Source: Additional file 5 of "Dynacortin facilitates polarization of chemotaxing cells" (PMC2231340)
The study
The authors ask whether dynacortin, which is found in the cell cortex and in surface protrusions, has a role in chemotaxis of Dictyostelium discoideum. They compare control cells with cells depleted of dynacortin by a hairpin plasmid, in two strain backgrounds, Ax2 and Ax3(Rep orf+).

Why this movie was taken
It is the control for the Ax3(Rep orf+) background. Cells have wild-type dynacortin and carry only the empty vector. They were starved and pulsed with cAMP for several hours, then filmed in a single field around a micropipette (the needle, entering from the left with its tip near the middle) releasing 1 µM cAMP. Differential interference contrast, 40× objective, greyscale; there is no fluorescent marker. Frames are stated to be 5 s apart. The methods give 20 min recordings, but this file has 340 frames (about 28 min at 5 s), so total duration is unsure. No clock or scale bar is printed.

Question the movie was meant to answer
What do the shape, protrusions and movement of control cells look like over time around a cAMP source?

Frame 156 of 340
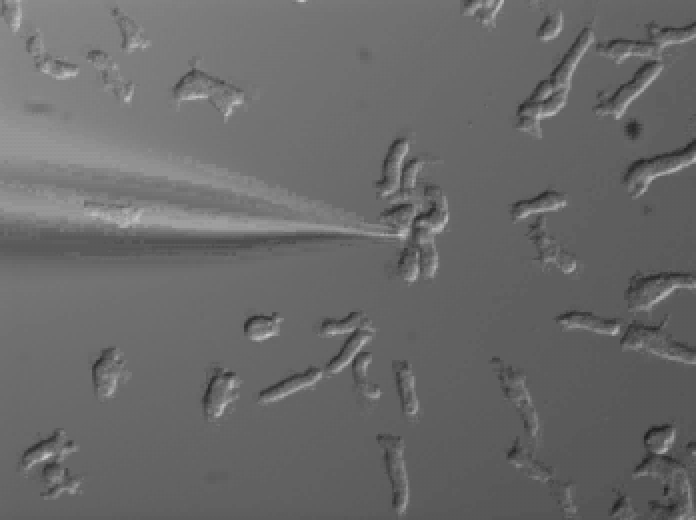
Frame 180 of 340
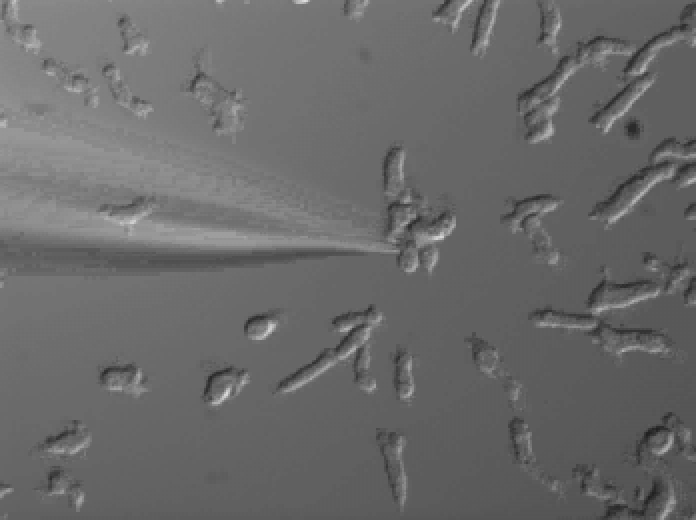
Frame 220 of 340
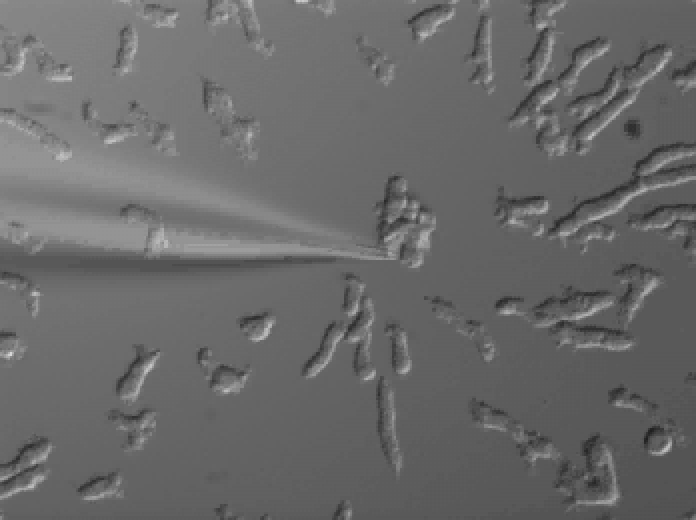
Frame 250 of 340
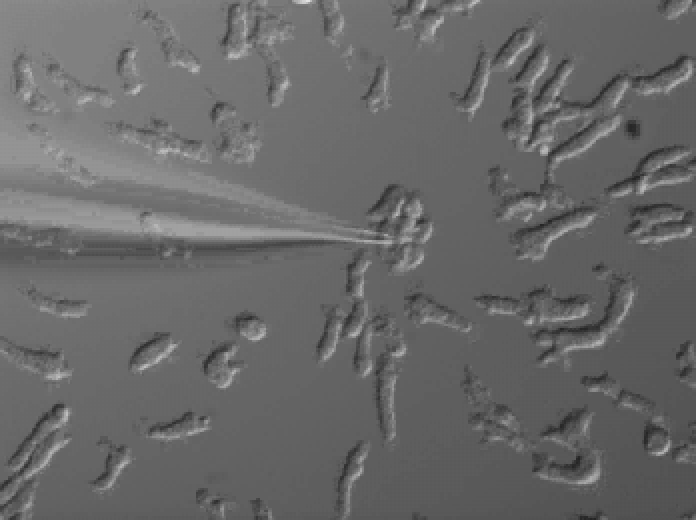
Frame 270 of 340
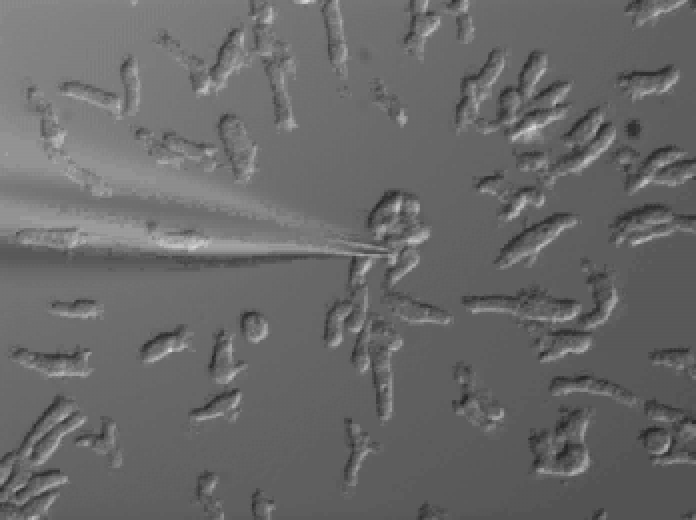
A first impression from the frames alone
A recruited file arrests at a fixed point and fans into a rosette that persists. Seen: the leading end of the upper-right file reaches roughly its final position by about frames 156-180 and stays there to frame 340 (about 13-15 min at 5 s per frame). Cells keep arriving behind it, bunch, and by frames 250-270 splay with their fronts together and tails outward. Only two cells are seen leaving for the mound, around frames 310-327. Cells nearby keep advancing, so the whole area is not blocked. Inference: the group may have become a secondary centre, through its own cAMP release, adhesion or mutual blocking of fronts. A file that stops inside an imposed gradient is not explained by simple needle chemotaxis.

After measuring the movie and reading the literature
Amoebae pile up short of the needle
In one movie, a file of starved amoebae crawling toward an artificial attractant stalled about 50 micrometres short of it and piled into a fan-shaped clump for several minutes, but cells joining it still pointed at the needle and several later left, so the clump looks more like a sticky traffic jam than a rival source.

Starved Dictyostelium both follow a cAMP needle and interact: they relay cAMP, adhere and follow one another. The question was whether one upper-right group stopped short of the needle and became a second centre.

The decisive test first. A second centre should draw approaching cells. For cells where the directions to needle and group differ by at least 34 degrees, 15 of 15 axis measurements lay closer to the needle. They come from only about three cells, repeatedly measured. This counts against attraction from a distance but cannot exclude it at contact. Two results go the other way: one cell's front later shifted toward the group before it continued to the mound, and an unvalidated optical-flow measure favoured the group at frames 156-212, then the needle. A cAMP sensor or adenylyl cyclase-null cells would be needed and cannot be had here.

The stall itself is real. The group's front gained about 6 px between frames 149 and 233, five minutes of real time, about 51-53 um from the tip; a lower-right cell gained 119 px over an equally long interval. A right-hand neighbour was slow as well, so the slowing is not unique to this group. The fan is real: three or four cells had axes converging on the group's front, 140-154 px short of the tip. The dust spot did not drift.

Three details change. The file repeats frames: 95 of 340 are near-duplicates, so the episode lasts about 11 min. The front is not fixed; it creeps forward, then falls back as the core leaves focus. And five cells leave by eye, not two, leaving about three or four.

The best reading is a temporary jam of adhesive cells en route to the needle. What is seen is the stall, packing and partial dissolution; adhesion, blocking and cAMP release are untested. Similar clumps occur by eye elsewhere in this field and in 1 of 3 other movies, the Ax2 control. The two dynacortin-depleted movies show none, but have many rounded cells and few files.

The source paper shows the group unmarked in Fig. 2E and excluded colliding cells from its detailed motility analysis. The nearest paper opened, PMC3642071, reports that wild-type streams in imposed cAMP gradients break into clumps and that aca- cells do not clump. One more example beside a micropipette adds little.

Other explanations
1. Secondary centre attracting cells by its own cAMP, about 20%. For: convergent fan; the late front shift of one cell; wild-type relay-dependent clumping in imposed gradients (PMC3642071). Against: 15 of 15 axis measurements (about 3 cells) favour the tip; five leavers. Missing: cAMP sensor, aca- cells.
2. Weak or lost needle signal as sole cause, about 8%. For: slow right-hand neighbour. Against: lower-right cell advances throughout; approaching cells aim at the tip.
3. Slow or damaged lead cell as seed, about 7%: not traceable in the pile.
4. Substrate obstacle, about 3%: none visible before arrival; the dust spot is about 100 px away and cells cross the site.
5. Artefact, about 2%: no drift; duplicate frames are evenly spread and only stretch the clock.

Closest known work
PMC3642071 (opened, passages) is nearest: in imposed linear cAMP gradients, wild-type cells form streams 'unstable towards swirling clumps'; aca- cells neither stream nor clump. Same: cells clump within an imposed gradient. Different: linear chamber, not a micropipette; swirling, which I did not measure. PMC6408547 (opened, passages): simulated cAMP centres arise where cells are denser; no imposed source. PMC7213982 (abstract only): contact following in a non-chemotactic mutant. Left as new: only one example of a fan-shaped jam beside a micropipette, a detail rather than a new kind of event. Searches cover titles and abstracts of open papers only.

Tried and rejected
Dense optical flow: mixed and unreliable. Near-zero tip-directed mean for the inner field at frames 156-212 suggested a field-wide pause, which the kymographs contradict; in cells where directions differ it gave motion toward the group at 156-212 (0.36 px/frame, and -0.53 toward the tip) but toward the tip later (0.34 and 0.46). The first of these goes against my reading; it was not validated, since the version with synthetic-shift calibration returned no output, and the axis test does not agree with it. Front values of 110-111 px after frame 233 belong to another object and were not used. The axis test uses hand-picked cells, undirected axes and a fixed group centre (540,135).

